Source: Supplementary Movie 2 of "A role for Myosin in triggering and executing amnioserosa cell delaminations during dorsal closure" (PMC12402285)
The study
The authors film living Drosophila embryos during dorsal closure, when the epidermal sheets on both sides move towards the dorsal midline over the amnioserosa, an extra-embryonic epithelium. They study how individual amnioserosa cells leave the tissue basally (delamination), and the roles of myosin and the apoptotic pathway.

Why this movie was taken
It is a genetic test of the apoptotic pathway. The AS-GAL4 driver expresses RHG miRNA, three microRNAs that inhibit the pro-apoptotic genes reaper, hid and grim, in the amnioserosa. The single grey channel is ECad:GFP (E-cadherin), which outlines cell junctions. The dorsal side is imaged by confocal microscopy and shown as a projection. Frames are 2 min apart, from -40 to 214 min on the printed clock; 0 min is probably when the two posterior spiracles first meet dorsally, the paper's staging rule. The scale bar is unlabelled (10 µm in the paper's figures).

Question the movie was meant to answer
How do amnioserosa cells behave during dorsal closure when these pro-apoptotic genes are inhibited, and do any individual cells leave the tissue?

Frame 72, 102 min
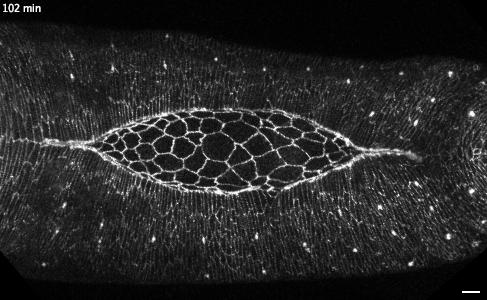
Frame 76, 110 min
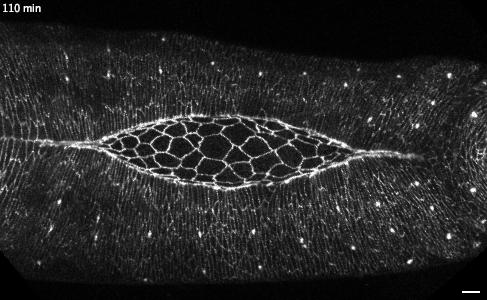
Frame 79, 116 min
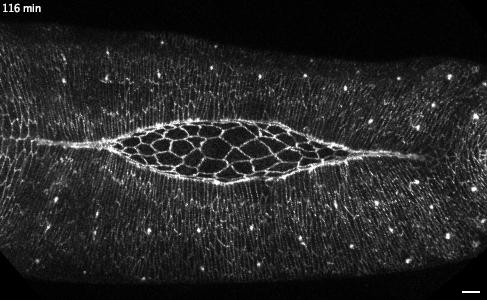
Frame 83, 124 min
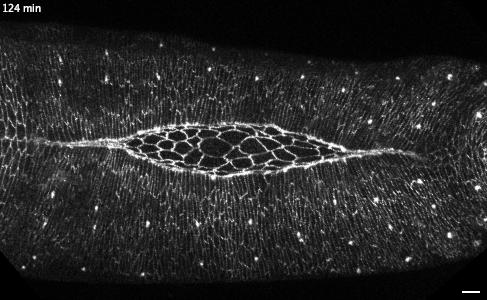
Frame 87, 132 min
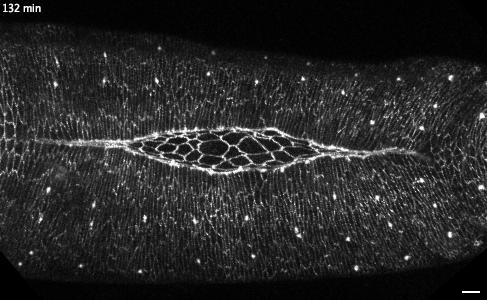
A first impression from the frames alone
A cell that may be stalled part-way through apical constriction. Frames show one interior cell staying very small, beside a thick, bright, kinked ECad:GFP junction, for about 40 min (102 to about 146 min) while it neither closes nor properly reopens. Earlier notes used it only as evidence against exit. The combination of a small apex, a thickened junction and long persistence could instead be an extrusion that starts and then arrests. Inference: if constriction can start without full reaper/hid/grim activity but the irreversible step cannot finish, the knockdown would leave stalled cells as well as fewer exits. A plain small cell with a folded border is the main alternative.

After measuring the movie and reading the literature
Small cell shrank early, then followed the sheet
In one fly embryo with cell-death genes turned down, one cell of ordinary size shrank faster than its neighbours for about ten minutes and then only kept pace with the closing sheet; uneven shrinkage among ordinary cells explains this at least as well as a stalled exit.

What is missing comes first. Calling this an arrested exit needs a rate of similar cells in controls and in other RHG embryos, and a caspase, myosin or depth marker. Control tracking failed on inspection, there is one whole-amnioserosa RHG movie, and it shows outlines only. The finding is 1 cell in 1 embryo.

The reader saw a small wedge-shaped amnioserosa cell that seemed to hang for about 40 min beside a bright folded border. The cell is real, but its history changes the description. It was not born small: for about an hour it was an average cell, 588 px² against a tissue median of 575. Around frames 56-62 it shrank faster than its surroundings, to 0.65 of its area while the median cell went to 0.76, and from about 0.7-0.8 to 0.47 of its neighbours' mean area. It was not frozen afterwards: in the reported window it halved, in step with the sheet (0.60 against 0.54). Only its relative size was steady, 0.46-0.58 until frame 90. Part of its small look comes from a giant neighbour. The border they share shortened, brightened and folded, ending 2nd-3rd most folded of 54-61 borders.

Is it a stalled exit? The one clean control exit I measured falls from 370 to 36 px² in 8 min and is gone in the next frame. This cell's excess shrinkage is much shallower and stops early. An arrest predicts that; so does ordinary uneven contraction. Evidence cuts both ways. For something unusual, its neighbour-relative drop is 2nd of 32 tracked cells, early, and held for about 56 min. Against, cell 113 dropped slightly more yet remained larger than the median, cell 54 is equally small relative to its neighbours, and 9 of 40 tracks lost a larger share of area by frames 73-77, several of them near edges.

The paper says RHG miRNA prevents all delaminations and cites this movie. I found no analysis of partial constriction in the text read, in Figs 1 and 6, or in the supplement text. The nearest opened work, PMC9233712, finds abnormal small cells in hid-depleted notum clones and slow constriction with p35. What would be new is only the timed constriction and plateau in amnioserosa.

Seen: normal start, modest excess shrinkage, then the sheet's rate, and a folded bright border. Untested: cause and mechanism. I judge ordinary uneven contraction about 75% likely and an arrested delamination about 15-17%.

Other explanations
1. Delamination that began and arrested under RHG knockdown, ~17%. For: normal size at first, early excess shrinkage, relative plateau; the notum precedent. Against: the one clean control exit (n=1, Movie 1B) falls from 370 to 36 px² in 8 min and is gone in the next frame with neighbours still large, whereas W loses about 35% and its tissue about 24% over a similar time; a similar drop in cell 113 left a large cell; the paper sees GC3Ai only in delaminating cells or at the canthi. Needed and missing: rate of such plateaus in controls and other RHG embryos, a caspase or myosin reporter, z view.
2. Always a small cell with a folded border, ~3%: contradicted by the back-track (~570 px² for about an hour).
3. Projection or curvature effect, ~5%: outlines stay sharp and area changes are mostly smooth, but no z data were available.

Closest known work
PMC9233712 (opened by keyword), nearest: pupal notum, hid-dsRNA clones hold abnormal small cells with high acetylated tubulin not seen in wild type; optoDronc + p35 cells constrict slowly. Same: small persistent apices when the death pathway is blocked. Differs: other tissue, many cells, markers and controls. Left as new, if real: one amnioserosa cell with a timed constriction and then a relative plateau.
PMC13687027 (opened by keyword): notum cells transiently activate effector caspases and survive; no stalled apex under knockdown in the passages read.
PMC12402285 (source, opened): RHG prevents all delaminations.
PMC3174941, PMC3997421 (not opened, openings only): amnioserosa pulsation and contraction, background.

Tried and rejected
Full-resolution optical-flow tracking returned nothing; rerun on a coarser grid. Automatic control tracking failed: contours leaked and labels vanished while cells remained, so no control rate of exits or plateaus is claimed. Skeleton-count tortuosity gave ratios below 1 and ranked W-87 27th of 51; it was replaced by routed path length. Tracks 84/76, 57, 136 and several edge cells fail late, so counts over 32 or 40 tracks are approximate. 'Always small' was rejected. My first draft quoted the 38% drop over 6 min, which uses a trough frame; the median-based 35% (tissue 24%) replaces it.

